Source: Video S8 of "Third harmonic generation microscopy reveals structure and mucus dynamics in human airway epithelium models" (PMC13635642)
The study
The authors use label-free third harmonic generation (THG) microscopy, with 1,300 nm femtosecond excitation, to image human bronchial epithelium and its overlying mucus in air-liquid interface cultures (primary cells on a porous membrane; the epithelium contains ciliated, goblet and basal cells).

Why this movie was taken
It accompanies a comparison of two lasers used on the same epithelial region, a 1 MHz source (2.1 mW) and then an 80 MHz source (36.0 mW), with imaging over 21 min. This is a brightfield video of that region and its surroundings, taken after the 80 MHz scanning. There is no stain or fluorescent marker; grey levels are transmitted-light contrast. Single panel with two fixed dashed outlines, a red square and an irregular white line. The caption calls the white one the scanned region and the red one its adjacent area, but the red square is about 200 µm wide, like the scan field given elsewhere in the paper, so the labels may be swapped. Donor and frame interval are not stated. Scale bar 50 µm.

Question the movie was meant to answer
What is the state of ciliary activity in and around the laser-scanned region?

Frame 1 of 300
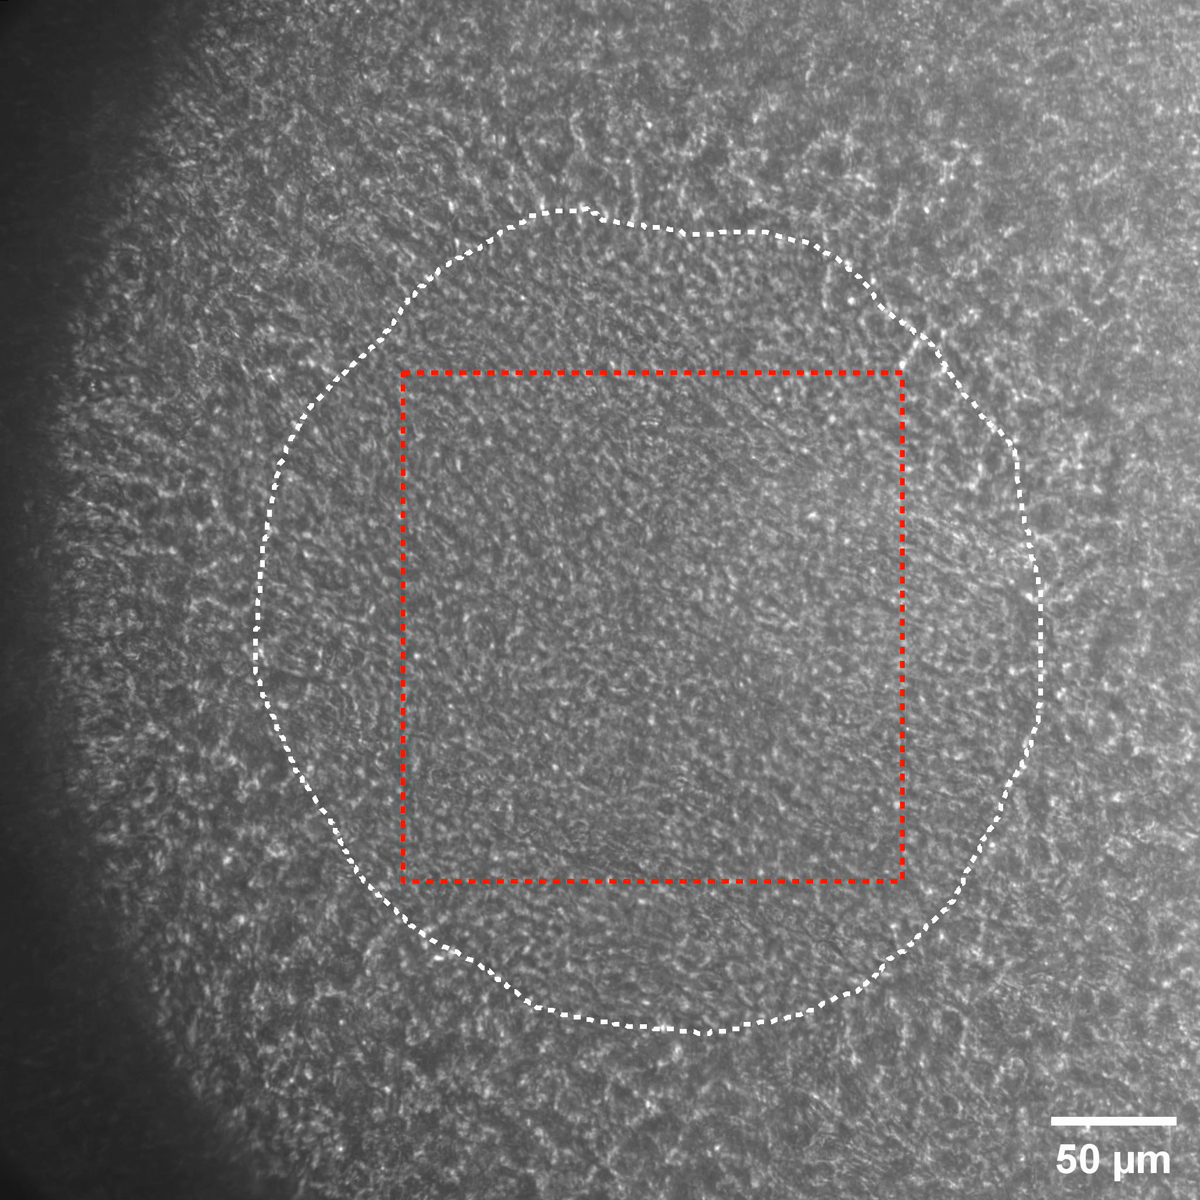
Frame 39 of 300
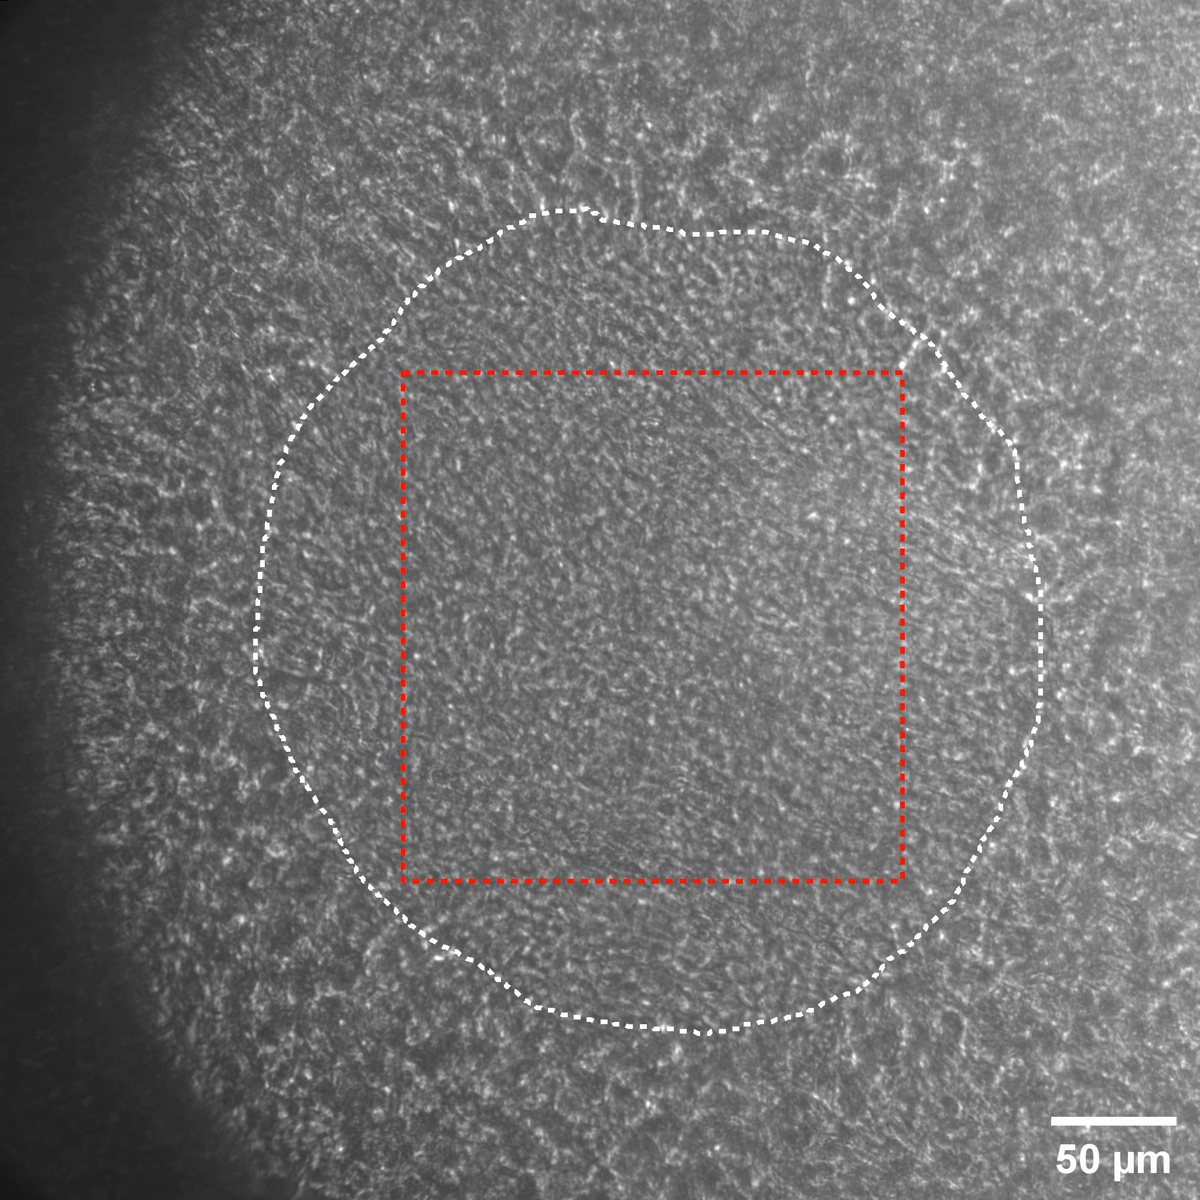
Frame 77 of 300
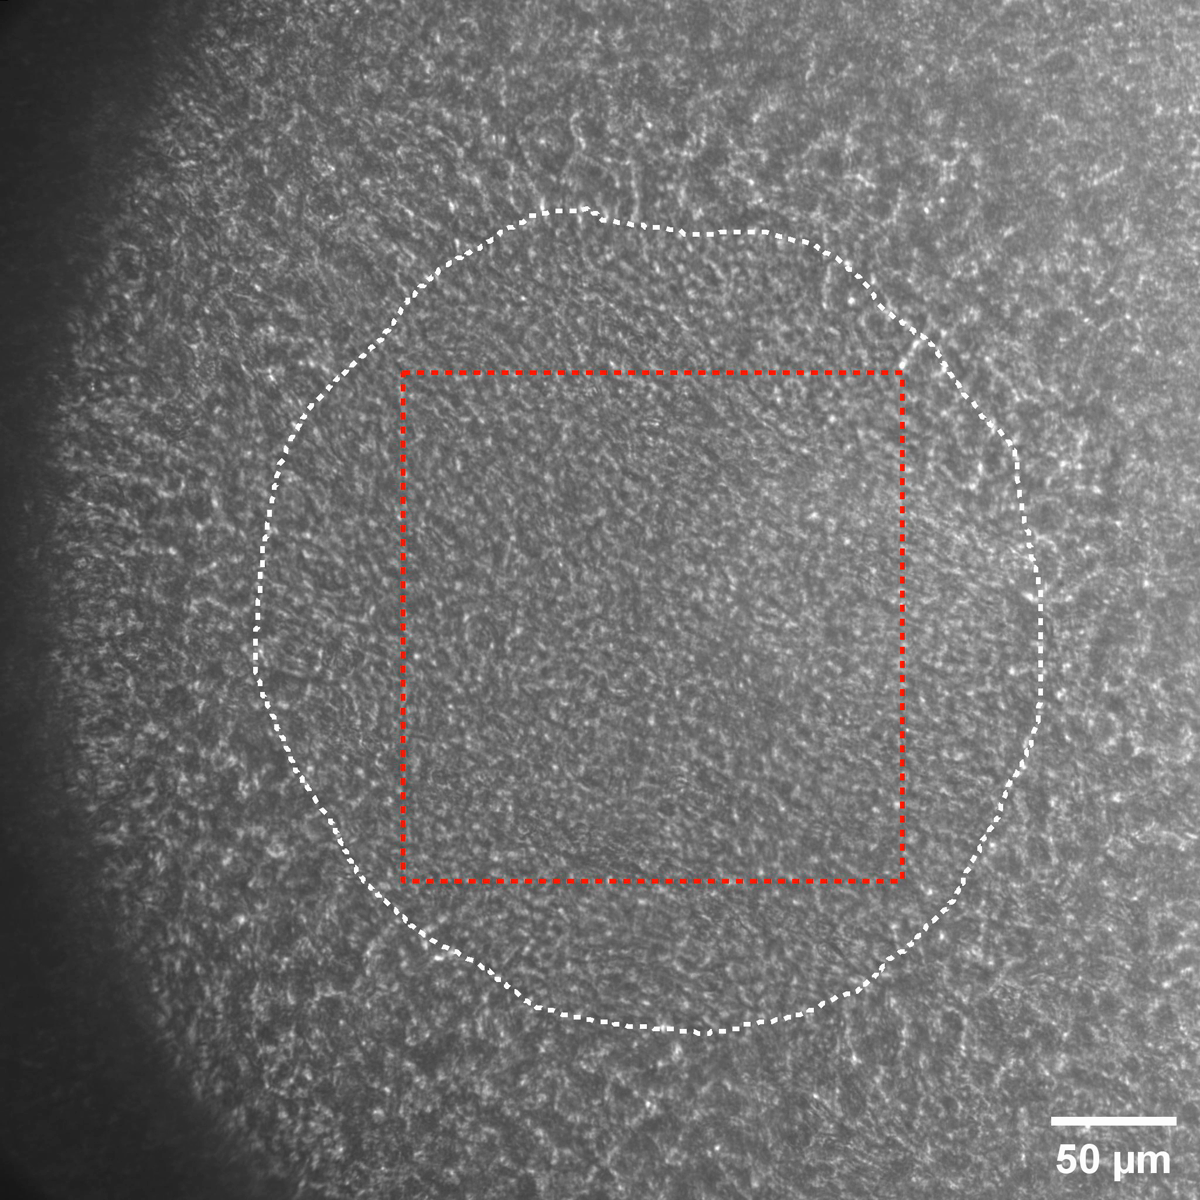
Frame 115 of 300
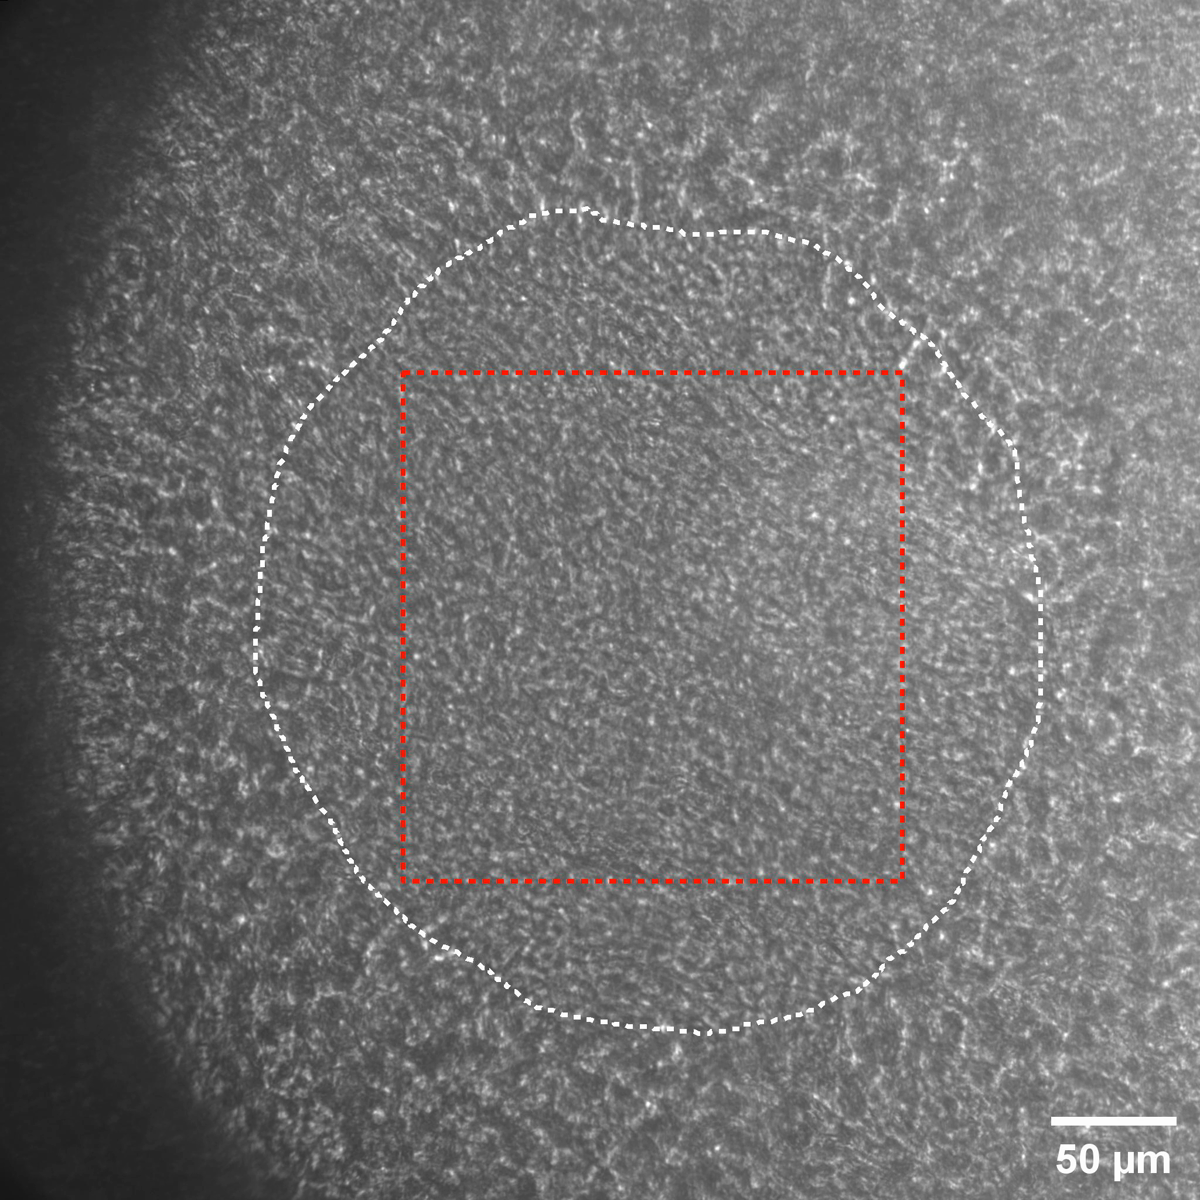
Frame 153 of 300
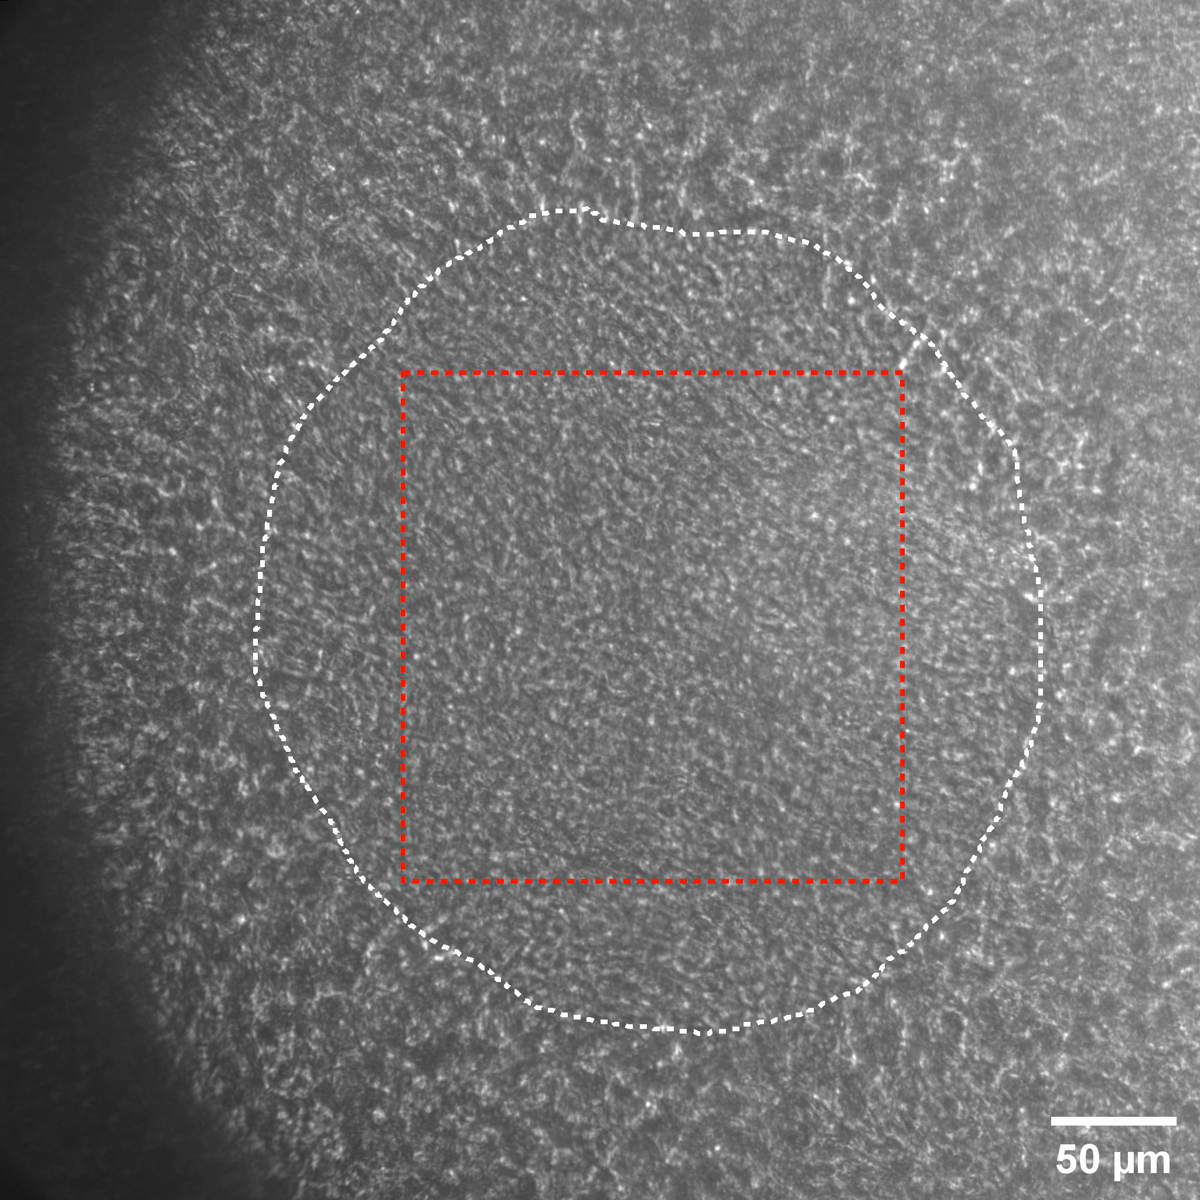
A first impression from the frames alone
The still zone is lopsided, with a still extension 60–80 µm past the outline on one side. Seen (notes 2 and 7, repeated through the movie): beating begins within about 30 µm of the outline above and to the right, but only 60–80 µm past it below and toward the lower left, where the surface is in focus with coarse relief. Inference: symmetrical heat spread from an even scan would not do this. Mucus carried downstream by coordinated cilia, uneven fluid depth, loss of upstream drive, or a naturally cilia-poor area could. A downstream plume of concentrated or stalled mucus would be a new way for local damage to stop distant cilia. Dim lighting toward the left lowers sensitivity there.

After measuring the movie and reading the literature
Still cilia zone is lopsided around laser scan
In one film of a laser-damaged human airway cell layer, the patch of motionless cilia is not centred on the scanned square but reaches about 65–75 µm past the drawn outline on one side, and the film cannot show why.

What is missing comes first. This is one lesion in one film, with no view before the scan, no flow marker and no cilia stain. Tests for flow direction found nothing, so any claim about 'downstream' is untested.

What is seen is firm. A map of fast flicker shows beating cilia around a silent centre. Just outside the drawn outline, 63 of 3,837 bins beat at lower left, against 3,465 of 3,499 at upper left and 4,310 of 4,310 at upper right; 5 of 16 sectors are mostly still. From left to below-lower-left, beating resumes 64–72 µm past the outline; at upper left, about 8 µm. Movie halves agree there, but not straight below, where the edge is ragged.

Dim light is not the reason. At equal brightness nearly all upper-left bins beat and 8–21% of the compared lower-left bins do. Upper-left beating added to the extension at a fifth of its strength is detected in 64% of bins; at a twentieth it is missed. Texture is as strong as in beating tissue.

The shape needs a small correction. The still zone has almost the area of the outlined disk but is shifted about 50 µm left and 50 µm down, while the outline is concentric with the scan square. At upper right, inside the outline, faint motion of about 15% remains, perhaps passive shaking by live neighbours (unproven). The smooth disk and the still zone therefore have different edges.

Why it is shifted is inference. The extension joins the lesion, and no detached still patch exists elsewhere outside the outline in 129,000 µm2, which weakens, without excluding, a naturally quiet patch. Mucus in this experiment formed a wedge and thinned under the 80 MHz beam, and drying is known to stop cilia patchily (PMC7966670). Uneven mucus and drying is my leading account, at 45%. Against it, the THG film could not be aligned to this view, and if both are oriented alike, damage emission is weakest on the side of the extension. Beat frequencies shift near the left rims but little at upper right, may be aliased, and have no distant control at lower left. A downstream mucus plume, extra exposure on that side and a pre-existing patch remain open.

The paper says beating stopped in and near the scan; it does not report the asymmetry. Nine searches of titles and abstracts showed no report of a one-sided arrest beside a focal lesion. The nearest injury map, a frog-skin wound (PMC5678121), does not mention one in the passages read. I rate this a new case of a known kind: uneven damage, measured once.

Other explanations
1. Naturally still or poorly ciliated patch touching the lesion: about 17%. For: no pre-scan view; control cultures average only 0.16 active area (PMC5799192). Against: this field is 82–100% beating in 11 of 16 sectors and has no detached still patch; texture resembles beating tissue.
2. Downstream plume of concentrated or stalled mucus (first reader's idea): about 15%. For: one-sided; mucus moved in one direction in Videos S1 and S6. Against: no translation found in any block, so 'downstream' is undefined here.
3. Extra laser exposure on that side (earlier field, stage shift, misplaced overlay): about 13%. For: labels conflict and the brightfield set-up is not described. Against: smooth disk and square are concentric, so a shifted overlay alone does not explain it.
4. Loss of upstream drive: about 4%; cilia are active motors (established knowledge).
5. Signals or toxic release carried one way: about 4%; no evidence either way.
6. Lighting, focus or compression artefact: about 2%; brightness-matched, contrast and injection tests reject it for beating above roughly 10–20% of normal.

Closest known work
Nearest result: PMC13635642 (source; opened): same film, no beating in and near the scan. New here: only that the still zone is off-centre, with numbers.
PMC5678121 (opened, passages): scalpel wound in Xenopus embryo skin, active cilia mapped by speckle variance before and after. Same: beat map around a focal injury, flow disrupted around it. Differs: mechanical, frog; one-sided still zone not mentioned in the passages read.
PMC7966670 (opened, passages): room air on sheep trachea stops mucus in seconds, halves CBF, leaves about 60% of the view active, active regions aligned along the trachea; reversible. Same: directional, patchy arrest on drying. Differs: no focal lesion.
PMC5799192 (opened, passages): patchy active cilia and swirl domains in human bronchial cultures; no injury.
PMC7242329 (opened, passages): beat direction follows mucus flow; no injury.
PMC4208781, PMC4128758 (search openings only): multiphoton photodamage.

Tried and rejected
Plain temporal SD: dominated by slow grey-level change, hid the still zone. Flow by space-time correlation and lagged centroid: no translation resolved; fast flow could decorrelate unseen. Slow displacement field: contaminated by fixed overlays and noise, not used (first attempt crashed). Coherence across the outline: peak choice fell at Nyquist, inconclusive. Frequency matching of the faint upper-right motion: power maxima lie -7 to 47 µm from the outline, consistent with passive shaking or light spread, not proof. THG-to-brightfield registration: best NCC 0.107, no winner. True beat frequency: not recoverable; peaks crowd the 0.5 c/frame fold. Correction to my first draft: it said ten searches; there were nine. It also gave the natural-patch rival 25%; a check lowered it.

